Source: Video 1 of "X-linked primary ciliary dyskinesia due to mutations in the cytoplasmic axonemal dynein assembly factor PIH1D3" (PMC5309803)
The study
The authors look for the genetic cause of primary ciliary dyskinesia (PCD), an inherited disorder of motile cilia, in unexplained families. They examine cilia structure and motility in patients' airway cells and in a zebrafish model.

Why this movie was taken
It is part of the high-speed video microscopy of respiratory cilia from affected people and healthy controls. This sample is from patient PCD392 II:1, a male with PCD who carries a nonsense variant (c.266G>A, p.Trp89*) in the X-linked gene PIH1D3. The cells are human respiratory epithelial cells; the paper describes sampling by nasal brush biopsy. The caption says the ciliated cells are seen from the side. Single greyscale transmitted-light panel, with no fluorescent marker or colour code described. The file has 105 frames of 320 by 240 pixels. No clock or scale bar is visible in the frames supplied, and the recording rate and magnification for this movie are not given.

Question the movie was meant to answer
What is the motility of the respiratory cilia in this patient's sample?

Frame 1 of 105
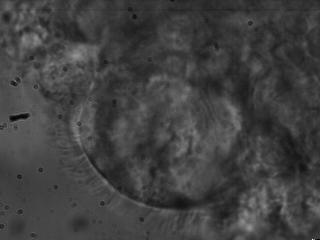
This brushed piece of airway epithelium has rounded up with its apical surface outward, and its multiciliated cells carry a dense coat of cilia that projects into the medium along the free, curved border. The cilia are seen in profile, without label, by transmitted-light contrast. Individual shafts can be made out in places, mostly fairly straight and roughly perpendicular to the surface, so this patient's cells have evidently built and docked many cilia.

In healthy airway, each cilium beats with a fast power stroke and a bent recovery stroke, and neighbours coordinate into waves that clear mucus. Outer and inner dynein arms drive this by using ATP to slide adjacent microtubule doublets, which the axoneme converts into bending. Dyneins are pre-assembled in the cytoplasm by chaperones and their partners, and PIH1-domain proteins are known to act in that step. The p.Trp89* stop in PIH1D3 probably removes the functional protein, and a male has no second X-linked copy to compensate. The prediction is cilia of normal outline that lack motor arms.

The upright, orderly shafts would fit idle cilia, but one frame can also freeze beating ones. The test is whether the shafts change angle or curvature in later frames, independently of movement of the whole cell cluster.

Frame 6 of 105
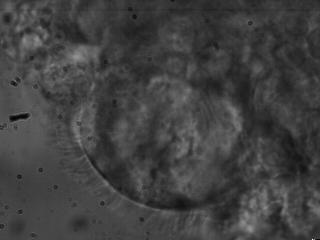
The cilia show no beat over these five frame steps. Along the free apical border, the shafts keep essentially the same outward angle and near-straight form, with no power stroke, no bent recovery stroke and no wave passing between neighbours. The epithelial cluster jogs one way and then back by a few hundredths of a cilium's length, and the ciliary coat goes with it, so the movement looks like passive rocking of the whole tissue rather than axonemal bending.

This is what we would expect if the axonemes lack working dynein arms: without motors to slide the doublets, a cilium would stay as a passive, elastic rod. The arms themselves cannot be seen here, so that remains an inference from the genotype. The stillness is also provisional, because at an unknown high frame rate five steps could cover only part of a beat. The motionless dark specks don't help judge fluid flow, since they also overlie the tissue and probably sit on the optics.

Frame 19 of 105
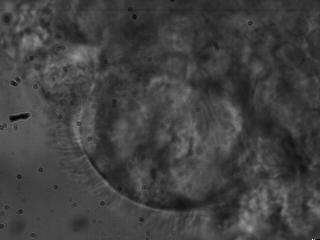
The cilia remain immotile through these 13 further frame steps while the whole tissue rocks to and fro twice. Along the free apical border the shafts hold the same outward angle and straightness, with no stroke, twitch or travelling wave. The two swings, furthest near frames 9 and 17, measure less than a tenth of a cilium's length, and the deep cells, the rounded neighbour and the ciliary coat make them together, so the coat is being carried rather than bending.

The longer sample strengthens the earlier reading. A beat could look frozen if the camera happened to match its frequency, but that would require many cilia all to hold that exact frequency without drifting, which is implausible for living epithelium. A very slow beat is still possible because the recording rate is unknown.

Loss of dynein arms, as expected from the PIH1D3 stop, would explain why the entire coat is affected: a pre-assembly defect should deprive every axoneme of motors. Stillness alone cannot prove this, since cilia on damaged or ATP-depleted cells also stop. The intact border and upright coat argue only weakly against such damage; ultrastructure and control samples would have to separate these causes.

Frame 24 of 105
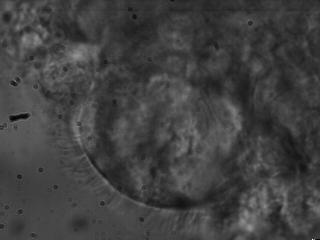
The cilia are still immotile while the whole tissue swings back. The epithelium slides by roughly a twentieth of a cilium's length, away from the medium under its lower curve and along the border toward the rounded neighbour, mostly in the first three frame steps. The deep cells, the neighbour and the coat share the movement, and through every successive frame the shafts keep their angle and near-straight form, with no stroke, flicker or passing wave.

Because the tissue is displaced as one rigid piece, nothing in this movement requires force from a cilium. The absence of even small, stiff flickering fits a coat with little or no dynein-driven sliding, as expected if PIH1D3 loss blocks assembly of the arms. A very slow beat, or cells that have lost ATP, is still not ruled out.

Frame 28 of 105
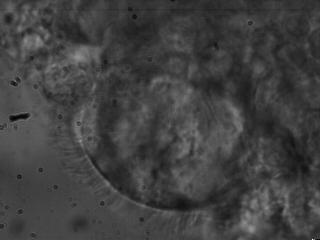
The cilia still do not beat. The whole epithelium swings along its ciliated border toward the granular cells, by almost a tenth of a cilium's length and fastest in the last two frame steps, and the rounded cell beside the border moves by the same amount. The shafts ride along on their apical surface, keeping their angle and near-straight form, with no stroke or wave passing along the coat.

This is the third swing in the same direction, after those near frames 9 and 17, so the tissue is being rocked repeatedly. A vibration of the preparation or microscope is the likeliest driver, since no ciliary stroke accompanies it. The dark specks stay put while the tissue moves, which supports the earlier view that they sit on the optics and cannot report flow.

The result again fits axonemes that cannot generate dynein-driven sliding, as predicted for PIH1D3 loss, but these four steps add little against a very slow beat or cells short of ATP.

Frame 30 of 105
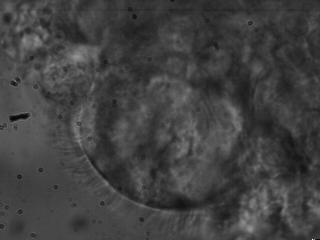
The cilia remain immotile while the epithelium swings back, toward the medium beside the ciliated border and along it toward the rounded neighbour. The two frame steps share the movement about equally, and the neighbour and the granular cells move by the same amount. The shafts keep their outward angle and near-straight form, and no bend or wave runs through the coat.

This reversal of the swing just completed is what a vibrating preparation would do, and it rules against settling. Beating cilia can also rock a loose cluster, but no stroke is visible to drive it here.

The coat is therefore still behaving as passive rods fixed to the cell surface, as expected if PIH1D3 loss leaves the axonemes without working dynein arms. Two more frames do little to exclude a very slow beat or energy-depleted cells.

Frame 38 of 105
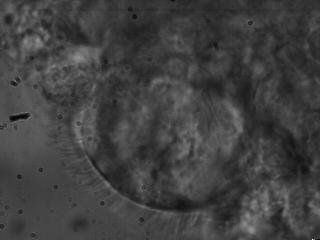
The cilia remain immotile over these eight frame steps while the tissue is rocked through another cycle. The epithelium first completes its swing toward the medium, then returns along the border toward the granular cells, with a sharp last step into frame 38. The ciliary coat, rounded neighbour and deeper cells move together. The shafts keep their spacing, outward angle and near-straight form, with no stroke, stiff flicker or passing wave.

The swing has now peaked near frames 9, 17, 28 and 38, so the tissue is rocked about once every ten frames. That rhythm could be mistaken for a ciliary beat, but it moves cilia, deep cells and non-ciliated neighbours alike and in step. The bodies of the cell sheets in the paper's control and other patient side-view clips also tremble about every 10 to 11 frames, so a vibration of the equipment is the likely source. The coat again rides as passive rods, as predicted if PIH1D3 loss leaves axonemes without dynein arms. Because the movie cannot show the arms or the cells' ATP supply, this longer stillness strengthens the motility finding more than it strengthens the proposed cause.

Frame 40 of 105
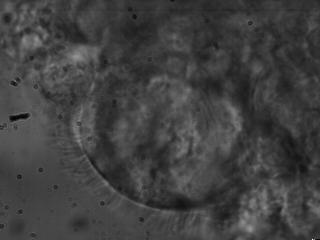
The cilia remain immotile while the epithelium swings back along its ciliated border toward the rounded neighbour, faster in the first frame step than in the second. The ciliated border, its neighbour and the deeper granular cells all move together. The shafts travel with their apical surface and show no stroke, twitch or passing wave.

This is the return half of the ten-frame rocking. Because the deep cells move at least as much as the ciliated edge, a local pull by cilia on their own cell is an unlikely cause. The coat behaves as passive rods, as predicted for PIH1D3 loss, but these two steps add little against a very slow beat or ATP-depleted cells.

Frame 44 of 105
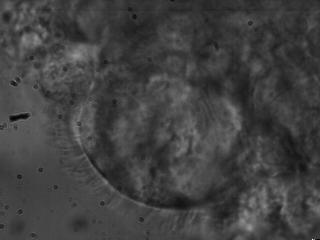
The cilia remain immotile over these four frame steps. The shafts along the free apical border keep their outward angle and near-straight form, with no stroke, flicker or travelling wave, while the cluster finishes its return swing along the border toward the rounded neighbour and slightly away from the medium. The deeper cells move with it and keep the pattern of their granules, so the epithelium is again being carried passively.

The upright posture of the shafts says little about the motors. Such small displacements exert little drag, so they hardly test stiffness, and in other cilia and flagella, dyneins deprived of ATP lock onto neighbouring doublets and stiffen the axoneme in rigor. An upright, still coat therefore fits both arm loss from the PIH1D3 stop and intact arms without ATP. The genotype makes arm loss more likely, but this movie shows only that the coat produces no visible beat.

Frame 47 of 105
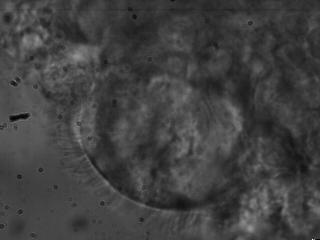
The cilia are still immotile. Over these three frame steps, the shafts along the free apical border, including those on the lower curve beside the granular cells, keep their outward angle and near-straight form. No stroke, twitch or wave appears. The epithelium starts its next swing along the border toward the granular cells, by roughly a twentieth of a cilium's length, and the ciliated border, rounded neighbour and deeper cells move with it, so the coat is again being carried passively.

Fine curved striations deep inside the rounded cluster keep their place within the moving tissue, with only slight contrast changes of the kind a small focus shift would give. They could be membrane folds or cilia at another depth, and they show no beat of their own either way.

The stillness remains consistent with failed dynein-arm assembly after PIH1D3 loss, but so short an interval adds little, and ATP depletion or a very slow beat is still not excluded.

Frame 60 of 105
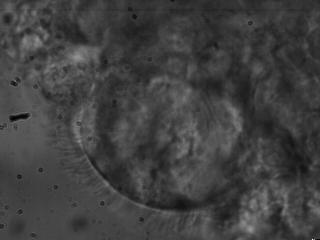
The cilia remain immotile through these 13 frame steps, the longest stretch since the early part of the movie. Along the free apical border and its lower curve, the shafts keep their spacing, outward angle and near-straight form, with no stroke, twitch or wave. The tissue rocks through another full cycle, with extremes near frames 48 and 58, and the granular cells, the deep striations and the coat all follow it without changing pattern.

The uniformity helps a little to narrow the possible defects. PCD cilia as a group may be static, twitch, beat with a rigid stroke or rotate (PMC3934921), so residual movement was possible here. A wholly still coat fits loss of both outer and inner dynein arms: in two other males with PIH1D3 loss, the respiratory cilia were immotile and markers of both arm types were missing (PMC7909641). Outer-arm defects alone can also leave many cilia immotile, so stillness does not identify the missing part. Vibration too small for this resolution could be missed, and stillness from ATP depletion remains possible.

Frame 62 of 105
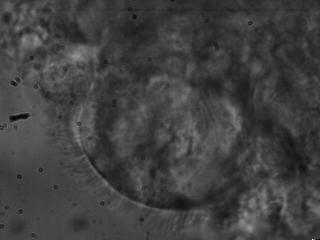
The cilia remain immotile over these two frame steps while the epithelium makes another return swing along its border toward the rounded neighbour. The ciliated border, the striated interior of the rounded cluster and the neighbouring granular cells all move by a small, equal amount. The shafts go with their apical surface and keep their angle and near-straight form, with no stroke or wave.

The timing continues the ten-frame rocking, so vibration of the preparation still explains it best. The movement brings out no visible beat or twitch in the coat. That fits axonemes with few or no working dynein arms, as predicted for PIH1D3 loss, but it is no test of motor function, and ATP-depleted cilia would behave the same way.

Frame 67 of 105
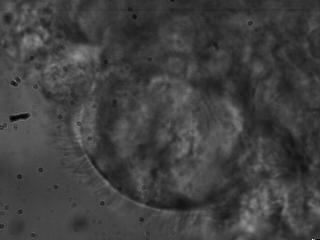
The cilia remain immotile over these five frame steps while the epithelium is carried toward the tissue side and along the border toward the granular cells, mostly in the last step. The ciliated border, the rounded cluster with its striations and the granular cells beside it shift together and keep their internal texture, so the tissue is again being displaced passively. Along the apical curve the shafts keep their angle and near-straight form, with no stroke, twitch or wave.

This reverses the previous swing, as the regular rocking of the preparation would. Functionally, a coat like this cannot propel fluid. In PCD generally, mucus then has to be cleared largely by coughing, which is why chronic airway infection follows. Failed dynein-arm assembly after PIH1D3 loss remains the likely cause, but this interval does not separate it from ATP depletion.

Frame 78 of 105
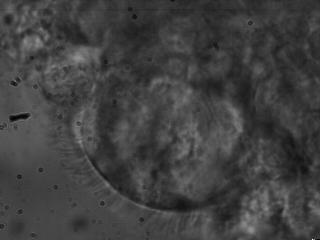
The cilia remain immotile over these 11 frame steps. Along the free apical border and its lower curve, the shafts keep their angle and near-straight form, with no stroke, twitch or wave. The tissue rocks through one more cycle, with extremes at frames 68 and 78 and its sharpest jolt in the last step, and the border, deep striations and granular cells are displaced together, so the coat is again carried passively.

The accumulated record now limits how slow a hidden beat could be. In the paper's control clip, seen from the same side, cilia complete a beat about every 40 frames. If both clips were recorded at the same rate, which is not stated here, the 77 steps so far would span almost two such beats. British diagnostic centres have recorded at 500 frames per second and found normal beats of about 10 to 20 per second (PMC3934921), which agrees with 40 frames per beat. A normal-rate beat should therefore have shown itself. Failed dynein pre-assembly after PIH1D3 loss remains likely, mainly because of the genotype.

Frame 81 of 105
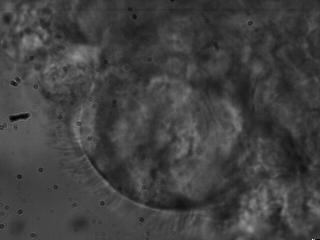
The cilia remain immotile over these three frame steps. Along the free apical border and its lower curve, the shafts keep their outward angle and near-straight form, with no stroke, twitch or wave. The epithelium makes its return swing along the ciliated border toward the rounded neighbour, and the border, the deep striations and the granular cells move together with their internal texture preserved. This again is passive rocking of the preparation.

The persistent contrast between a well-populated coat and no visible beat suggests that building cilia and powering them have come apart in these cells. From other work, intraflagellar transport delivers tubulin for axoneme growth, whereas dynein arms are pre-assembled in the cytoplasm before delivery. Losing PIH1D3 could therefore spare much of ciliary growth while depriving the axonemes of motors. The separation may not be complete: human sperm lacking PIH1D3 have shorter flagella (PMC7909641), and knocking the gene down in frog embryos nearly abolished epidermal cilia (PMC11208920). The movie supports growth without beating but cannot show the missing arms, and a loss of ATP after normal assembly would look the same.

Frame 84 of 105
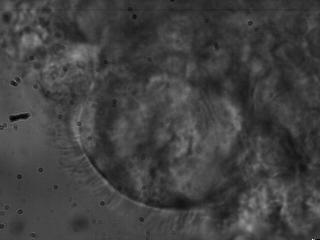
The cilia remain immotile over these three frame steps. Along the free apical border and its lower curve, the shafts keep their angle and near-straight form, with no stroke, twitch or wave. The epithelium finishes its return swing, moving mainly along the border toward the rounded neighbour, and the border, deep striations and granular cells shift together, so the coat is again carried passively.

That the stillness extends along the whole visible border fits X-linked inheritance in a male: every multiciliated cell carries the same single PIH1D3 copy, so none should be spared. A female carrier would instead be expected to have a mosaic of beating and still cells through random X inactivation. The uniformity does not prove the cause, because a biallelic autosomal defect or ATP loss throughout the sample would also affect every cell.

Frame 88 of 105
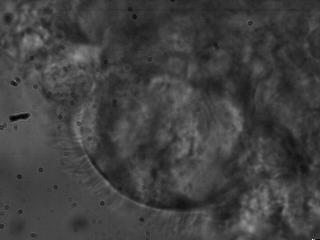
The cilia remain immotile over these four frame steps, while the epithelium swings out again along the border toward the granular cells, mostly in the last step. The ciliated border, the bright inner edge of the rounded cluster and the neighbouring granular cells move together by a similar small amount. Along the apical curve and its lower part, the shafts keep their outward angle and near-straight form, with no stroke, twitch or wave. The deep striations look a little fainter at the end, but they keep their place and orientation in the tissue, so slight defocus or motion blur from the jolt is likelier than ciliary activity.

The displacement is again shared by the whole tissue, which points to an outside disturbance of the preparation rather than force from the axonemes. The coat still behaves as expected if PIH1D3 loss has prevented dynein-arm assembly, but this short interval does not distinguish that from ATP depletion.

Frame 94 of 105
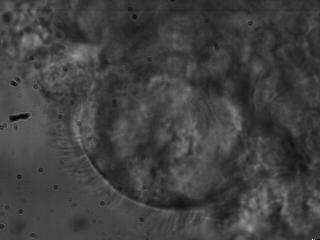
The cilia remain immotile over these six frame steps. Along the free apical border and its lower curve, the shafts keep their outward angle and near-straight form, with no stroke, twitch or travelling wave. The epithelium returns along the border toward the rounded neighbour by roughly a twentieth of a cilium's length, in step with the continuing rocking, and the coat simply goes with it.

The striations deep in the rounded cluster, which had looked slightly fainter, are clearer again in the same place and orientation. Such a reversible change without bending supports defocus or blur from the rocking rather than activity. If these striations are cilia at another depth, they are as still as those on the border, but membrane folds remain possible.

The continued stillness fits failed dynein-arm assembly after PIH1D3 loss, without excluding ATP depletion.

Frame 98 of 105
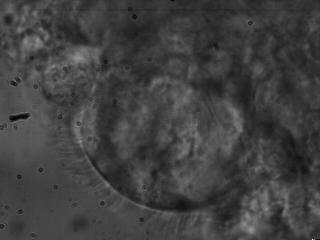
The cilia remain immotile over these four frame steps, while the epithelium makes one of its larger swings, along the ciliated border toward the granular cells, by almost a tenth of a cilium's length and mostly in the last step. The border, the rounded neighbour, the bright inner edge of the cluster and the granular cells move together. Along the apical curve and its lower part, the shafts keep their angle and near-straight form, with no stroke, twitch or wave.

The deep striations lose a little contrast in the final jolt, as they did near frame 88, and stay in the same place within the tissue. That fits passive rocking rather than ciliary activity.

No beating cilium is visible anywhere in the field, so the sample offers no internal sign that its cells still have enough ATP for motility. Failed dynein-arm assembly after PIH1D3 loss remains the likely cause, but that inference rests mainly on the genotype; the movie itself establishes only a still coat.

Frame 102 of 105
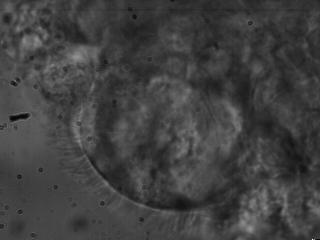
The cilia remain immotile over these four frame steps. Along the free apical border and its lower curve, the shafts keep their outward angle and near-straight form, with no stroke, twitch or wave. The epithelium swings back along the border toward the rounded neighbour, with the border, the bright inner edge of the cluster and the granular cells shifting together. The deep striations vary slightly in contrast without moving within the tissue, which fits passive rocking.

The stillness of a full coat remains the movie's main result, and failed dynein-arm assembly after PIH1D3 loss remains its probable cause. More of the same footage would not exclude ATP depletion. Permeabilizing the cells and supplying ATP could: axonemes with intact arms should resume beating, whereas axonemes without arms should stay still. Electron microscopy or dynein antibody staining would test for the arms directly.

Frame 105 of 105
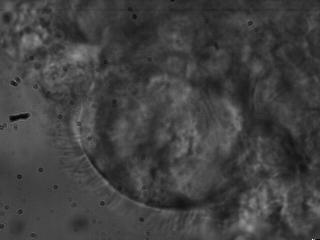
The cilia remain immotile to the end of the movie. Over these last three frame steps, the shafts along the free apical border and its lower curve keep their outward angle and near-straight form, with no stroke, twitch or wave. The epithelium completes one more small return of its rocking, along the border toward the rounded neighbour and slightly inward, and carries the coat with it.

The answer for this sample is a well-populated coat with no visible beat in any frame. Once the rocking of the whole tissue is subtracted, the coat varies no more than the deep cells, and a coat-wide sway of even a few hundredths of a cilium's length at a normal pace would have stood out. The paper's control cilia beat about every 40 frames, so at the same recording rate this movie would span about two and a half normal beats, though very slow or very small movements could be missed. The likely cause is that p.Trp89* removes PIH1D3, dynein arms fail to pre-assemble, and otherwise built axonemes cannot slide their doublets. The movie shows the immotility; the missing arms remain an inference from the genotype.

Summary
Airway multiciliated cells clear mucus when dynein arms, pre-assembled in the cytoplasm, use ATP to slide axonemal doublets and bend each cilium. In this patient's epithelial cluster, that output is absent. At frame 1 the cells carry a well-populated coat of near-straight cilia along the curved apical border, so they evidently built cilia. From frame 1 to frame 105 the shafts keep their outward angle and form, with no visible stroke, twitch or wave. The whole tissue is rocked as one piece about once every ten frames (peaks near frames 9, 17, 28, 38, 48, 58, 68, 78, 88 and 98), by up to roughly a tenth of a cilium's length, and the cilia ride along with it. Deep and non-ciliated cells share this rhythm, so it is not a beat; equipment vibration is the likely source. Real times cannot be given because the recording rate is unknown.

The p.Trp89* stop probably removes PIH1D3 function, and a male has no second X-linked copy. Failed dynein-arm pre-assembly would then leave built axonemes without motors. In two other males with PIH1D3 loss, respiratory cilia were immotile and lacked markers of both arm types (PMC7909641). The movie shows the still coat; the genotype supplies most of the argument for this cause.

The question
The respiratory cilia in this sample are immotile: no cilium resolved along the border beats visibly. For the cells in view, the movie answers the motility question clearly. Frames 1, 30, 60, 84 and 105 show the same shaft angles along the apical border. With the rocking subtracted, the coat varies no more than the deep cells throughout, whereas in the paper's control side-view clip the same comparison makes the ciliary band stand out, beating about every 40 frames. At the same recording rate, this movie would span about two and a half such beats. A very slow beat or vibration below the resolution could be missed, and one cluster may not represent the whole airway. The movie does not answer why the cilia are still: it cannot show missing dynein arms or exclude ATP depletion.

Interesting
First, the cells have a substantial ciliary coat despite having no visible beat. Airway ciliary growth may not strictly require PIH1D3 or motility. Other systems urge caution: human sperm lacking PIH1D3 have shorter flagella (PMC7909641), and knockdown in frog embryos nearly abolished epidermal cilia (PMC11208920). I am confident that the coat is present, but less sure that its length and density are normal; measuring both against controls, with electron microscopy of the axonemes, would test this.

Second, this coat is stiller than that of the paper's other patient seen from the side (PCD12), whose cilia still move unevenly once tissue motion is subtracted. The difference could reflect genotype, sample condition or ATP supply. The caption gives no genotype for that clip, so I cannot choose; repeat brushings and cultured cells from both patients would help.

Third, the cilia stand upright. Without arms they may be held by passive elasticity, whereas intact arms without ATP could lock them in rigor. I cannot choose between these from the movie. Permeabilizing the cells and adding ATP, with dynein antibody staining, would help separate them.

Fourth, fine curved striations lie deep in the rounded cluster. They lose and regain a little contrast with the rocking (for example frames 84–94) without bending, probably through slight defocus or motion blur. They could be cilia at another depth, perhaps facing an enclosed space, or membrane folds; I have low confidence in either. Focal stacks with acetylated-tubulin staining and a membrane marker would identify them.

